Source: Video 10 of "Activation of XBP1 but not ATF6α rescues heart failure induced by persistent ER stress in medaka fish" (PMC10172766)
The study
The authors use medaka fish lacking AXER, a gene encoding an ATP/ADP exchanger in the ER membrane, to ask what a lasting disturbance of the ER from fertilization onward does to the developing fish, and whether switching on individual branches of the unfolded protein response changes the outcome.

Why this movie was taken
It is one of a series of ten recordings of the caudal vein above the yolk, one per day from 5 to 9 days post-fertilization (dpf), in AXER +/+ (Videos 1-5) and AXER −/− (Videos 6-10) fish. By file order this is AXER −/− at 9 dpf; the genotype and age are not printed in the frames. Single panel, colour stereomicroscope view, apparently without any fluorescent marker; the methods follow blood by its red blood cells. 30 frames. The methods give 10 s for caudal vein recordings, but no clock is printed and the frame interval of this file is not stated. Scale bar 75 µm.

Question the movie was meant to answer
What is the state of blood flow in the caudal vein above the yolk in this mutant at this age?

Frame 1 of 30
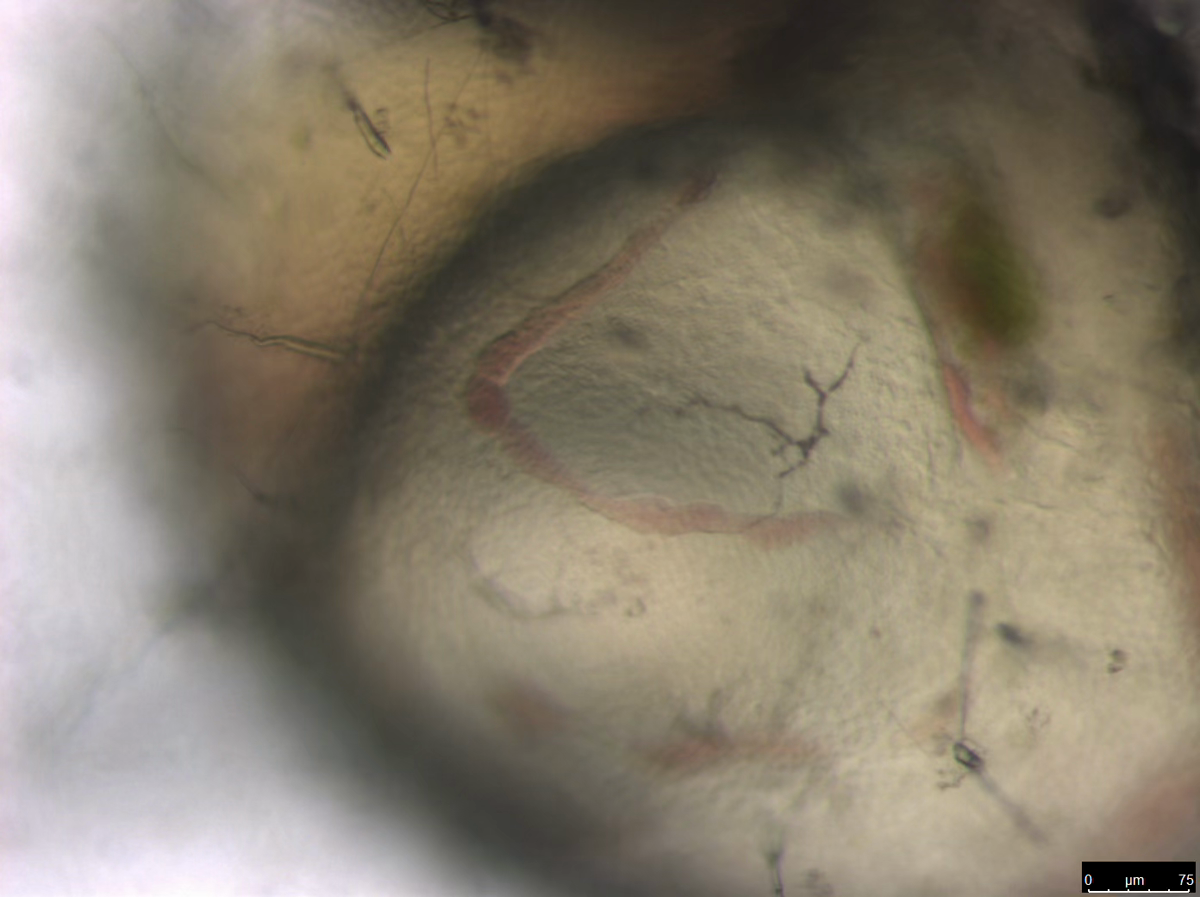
In this medaka, reportedly an AXER −/− fish at 9 dpf, red blood cells fill the vein that curves over the yolk, their haemoglobin providing the contrast without a label. In medaka embryos, the heart drives blood through the body, and veins crossing the yolk carry it back to the heart, exchanging gas and taking up nutrients on the way. A thin endothelial tube with a steady heartbeat behind it should keep these cells streaming.

AXER normally brings ATP into the ER in exchange for ADP. Chaperones such as BiP need that ATP to fold secreted and membrane proteins, so its loss could disturb the heart, vessel wall or blood only indirectly. The movie asks whether the red cells still travel.

The vein is open enough to hold a nearly continuous column of red cells, so blood formed and reached it. The column is densest at the sharp bend and paler along the limb beyond, and other haemoglobin-rich patches lie elsewhere over the yolk and beside the body. The uneven filling could mean pooled, slow or stopped blood, but differences in vessel depth could also produce it. One frame cannot separate these. A branched melanophore on the yolk offers a stationary reference for judging cell movement.

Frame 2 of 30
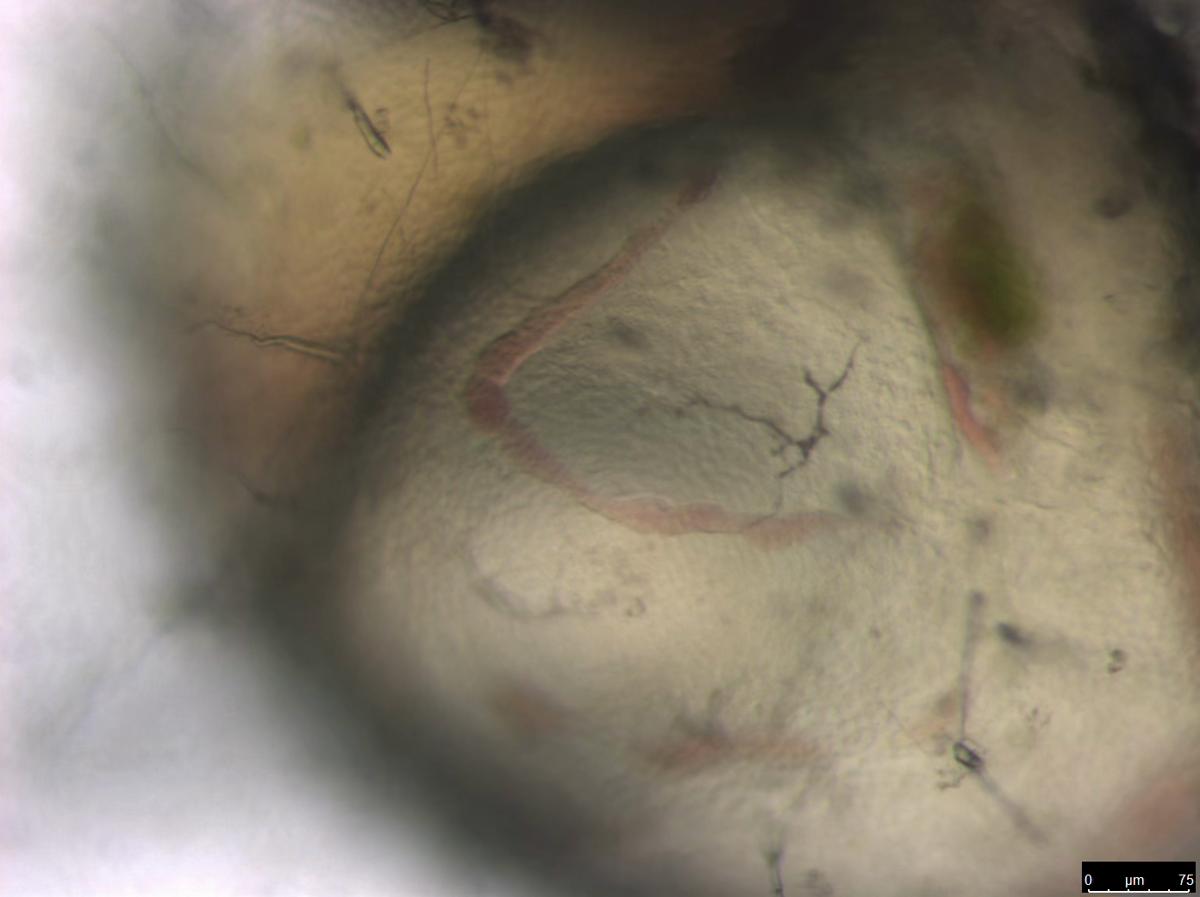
The red cells stay where they were. The dense stretch at the bend, the paler stretch beyond it and the fine mottling made by neighbouring cells in both limbs all keep their pattern, as faithfully as the bloodless yolk surface does.

This points to blood that is stopped or nearly so. In flowing blood, each cell is replaced by another, so the mottling should be redrawn from one frame to the next even if the vein stays full. In the matching AXER +/+ recording at this age, the mottling inside the vein is largely rearranged at every step while the yolk beside it holds still. Blood too fast to follow would therefore lose its pattern and not repeat it. The remaining doubt is the unknown frame interval, since a very short one could freeze slow blood over a single step.

The tissue at the shadowed yolk margin dims slightly, inside and outside the vein alike, so this is not a change in the red cells.

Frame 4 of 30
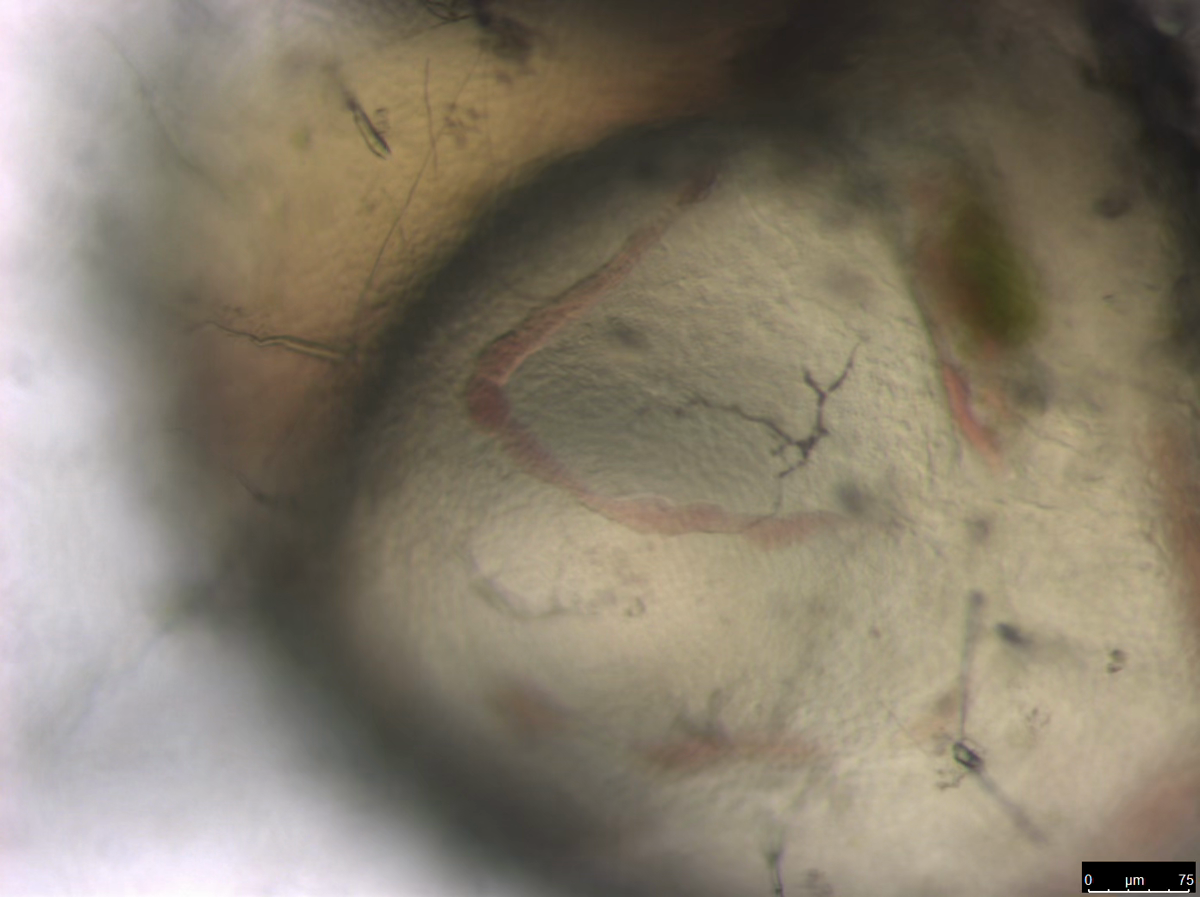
The red cells again hold their places. The mottling in the upper limb, at the bend and in the lower limb repeats its earlier pattern, so no clump of cells has been carried on and none has been exchanged for another. The haemoglobin-rich vessel beside the body keeps its pattern too, so the standstill is not confined to one loop of this vein.

A full vein in steady flow keeps its outline but not the arrangement of its cells. Here the arrangement itself persists, which favours stasis over fast flow.

The far part of the upper limb does brighten slightly, but the tissue just outside the vein brightens with it. The change therefore comes from the yolk margin, probably from something moving beneath or beside it, and not from cells shuffling in the vein. The loss of AXER cannot be tied to this standstill from one fish, but a flow defect is now a reasonable reading.

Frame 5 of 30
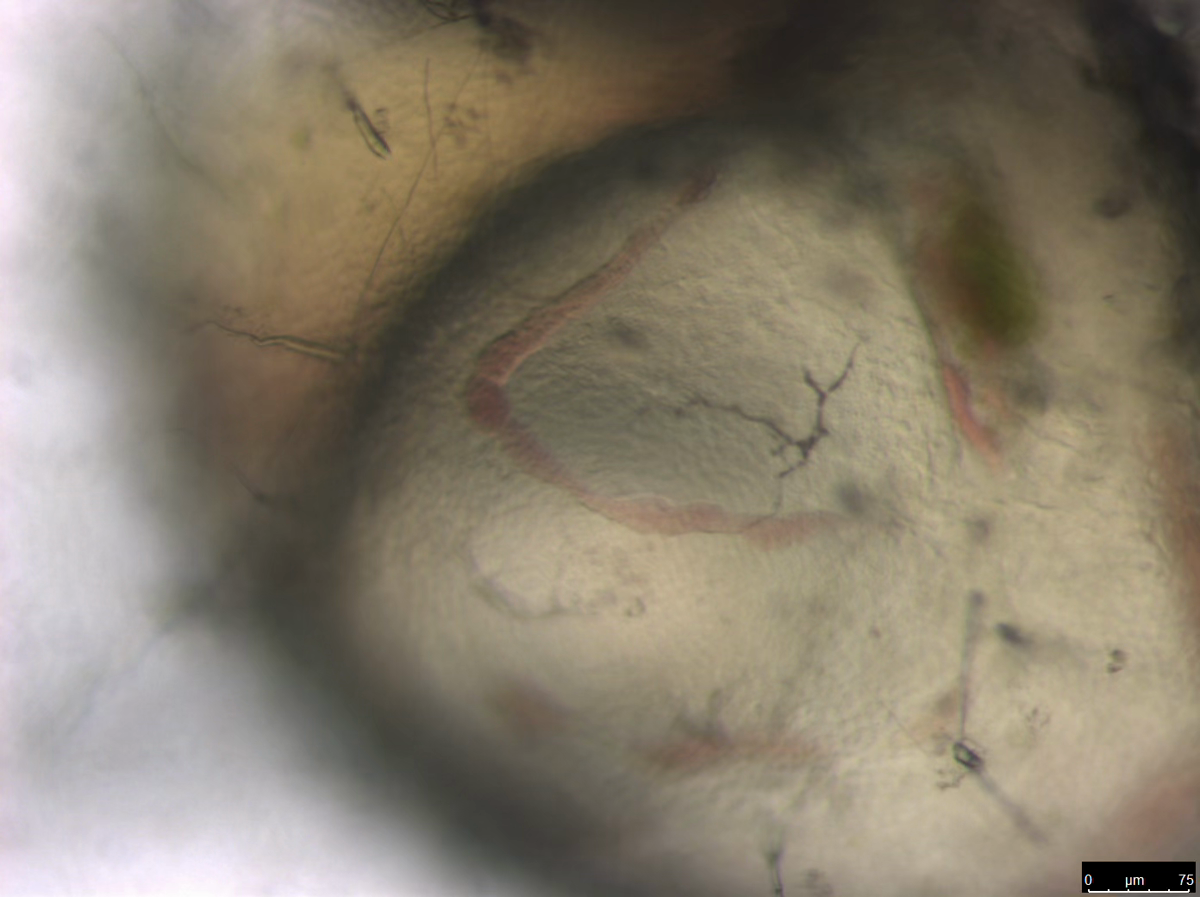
The red cell column stays at rest through this interval. It remains continuous from the upper limb through the bend to the lower limb, and the mottling within it repeats, so cells are neither advancing nor being replaced.

The uniform width means that cells are not piling up behind a fresh blockage or draining away. With the cell pattern fixed as well, the simplest explanation is a column without inflow or outflow, and not a balanced stream.

Standing blood in a vein does not by itself show that the heart has stopped. A weak heart, a loss of filling or a block elsewhere in the circuit could each leave this vein without flow, and this part of the vein cannot tell them apart.

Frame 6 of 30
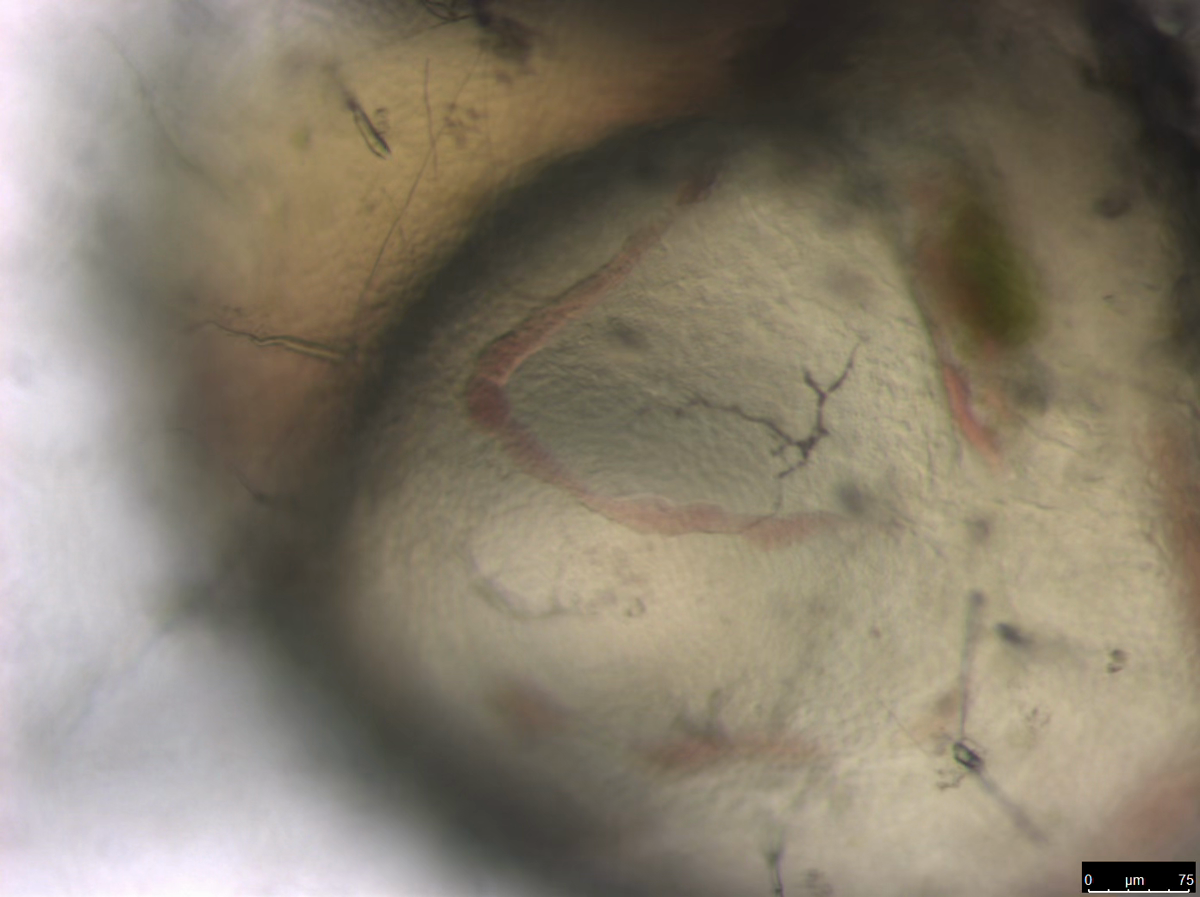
The red cells stay in place while the tissue of the shadowed yolk margin darkens. The upper limb crosses this margin, so the column and its paler stretch darken too, but tissue outside the vein changes by the same amount. The paler stretch keeps its haemoglobin tint relative to the rest of the column, so cells have not thinned out there and no plasma gap has opened.

The fixed mottling of the column supports the same view, because cells leaving a stretch would alter its grain.

The darkening probably reflects a mechanical movement near the margin, which shifts how light passes through the curved yolk edge. In medaka the heart lies between the embryo and the yolk (PMC3936829), so its contraction is one candidate, though a single darkening cannot identify it.

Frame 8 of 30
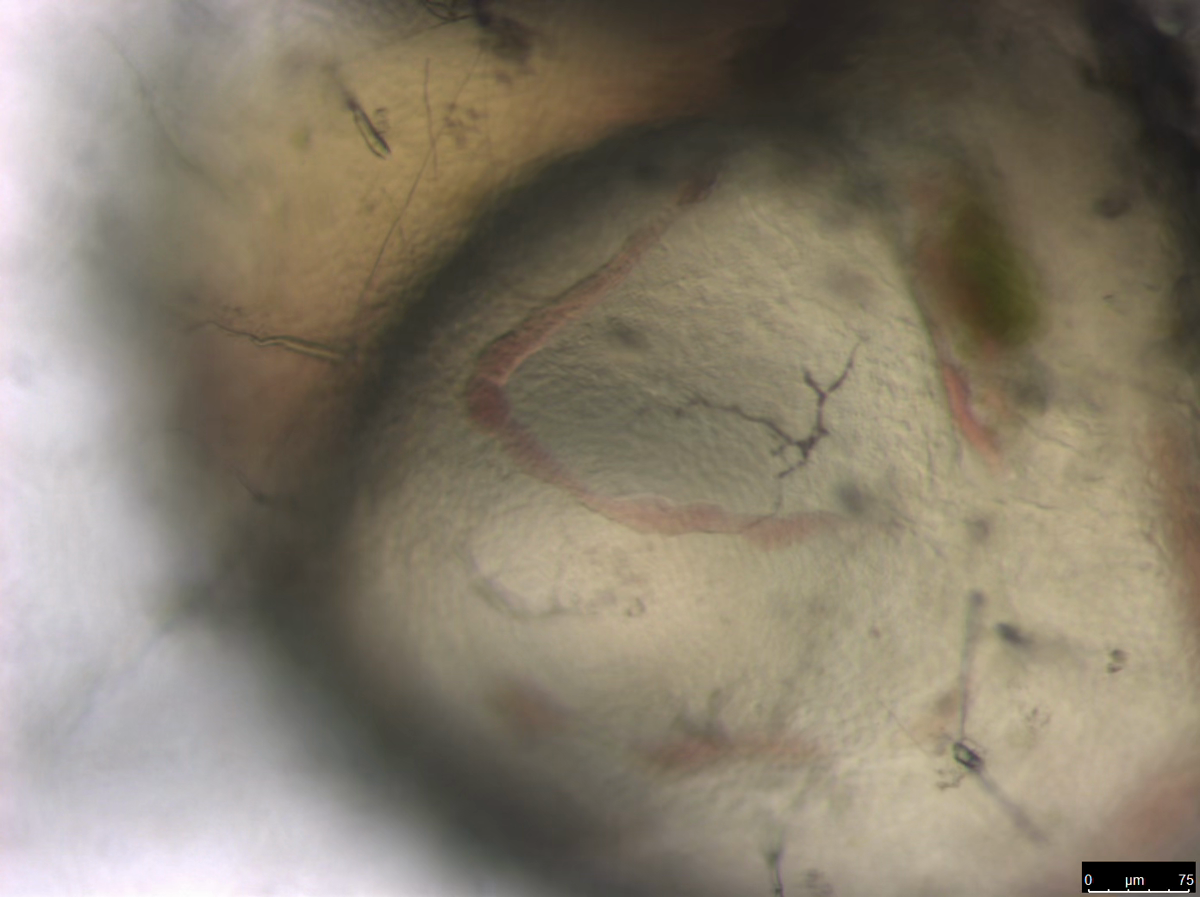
The red cells remain at rest, and the paler stretch near the shadowed yolk margin keeps the same haemoglobin content relative to the column beside it. It has not been refilled by cells, and its steadiness makes it a fixed feature of the vein, probably a thin or deeper part.

The mottling in both limbs and at the bend keeps its pattern, so blood is not rocking back and forth by any visible amount. A sluggish column pushed by each heartbeat would be expected to shift to and fro, and none of its clumps does.

The margin tissue brightens again after its darkening, inside and outside the vein together. This return suggests a movement that repeats near the yolk edge, while the blood crossing it does not respond.

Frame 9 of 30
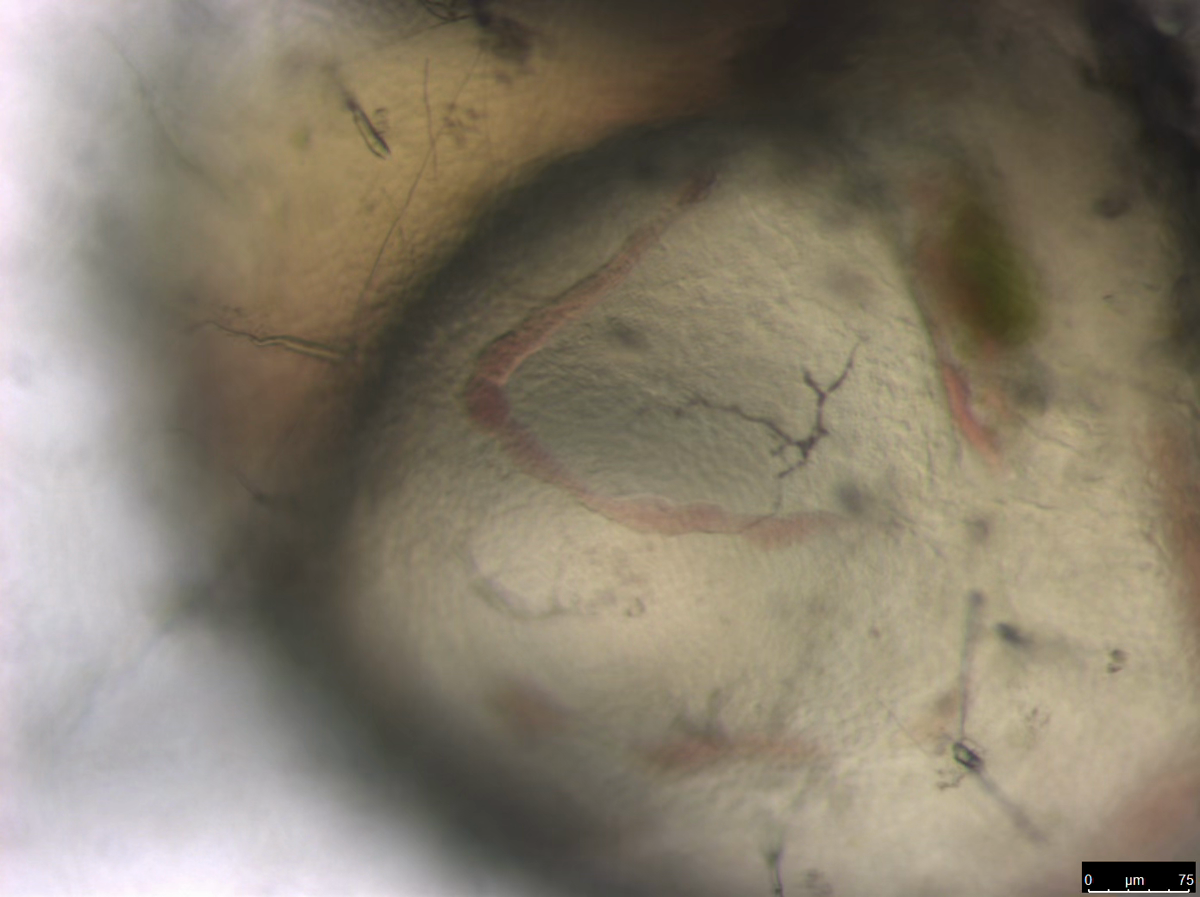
The red cells make no advance, but the tissue along the shadowed yolk margin has now brightened for the third time, about every four frames. The brightening covers the margin on both sides of the upper limb, and tissue across the yolk edge toward the head changes in the opposite sense, so a change in the lamp is unlikely.

This is probably the heart beating beside the yolk. In late medaka embryos ventricular contraction visibly deforms the yolk's oil droplet (PMC2410249), so a beat could well tilt the yolk edge. The AXER +/+ recording at this age shows a similar rhythm near its own yolk edge.

If so, this mutant's heart still contracts while its vein holds blood that does not move. The packed bend, the paler stretch and the mottling in both limbs keep their pattern through the beat.

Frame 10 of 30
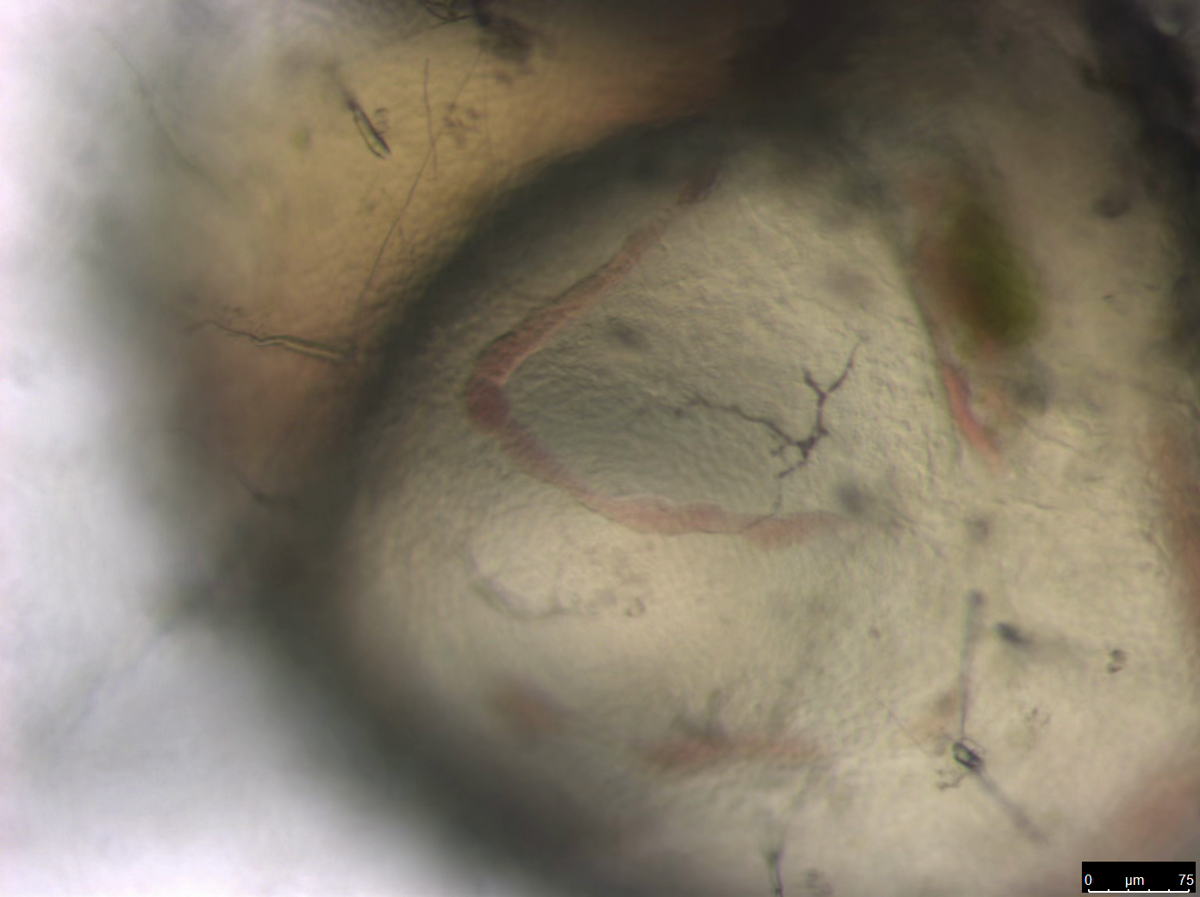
The red cells stay still as the margin tissue passes from the bright to the dark phase of its rhythm. The paler stretch seems clearer only because the tissue around it darkens. Its haemoglobin tint shows no more than a slight change against the column beside it, and the cell mottling through the upper limb repeats.

This explains why the stretch has looked distinct, faint and distinct again at one spot. It follows a movement outside the vein, probably the heartbeat, and not cells entering or leaving.

A beat that reaches the yolk edge yet moves no red cells means that pressure is not being turned into flow here. The heart may eject too little blood, or a block may lie elsewhere in the circuit. This vein cannot show which.

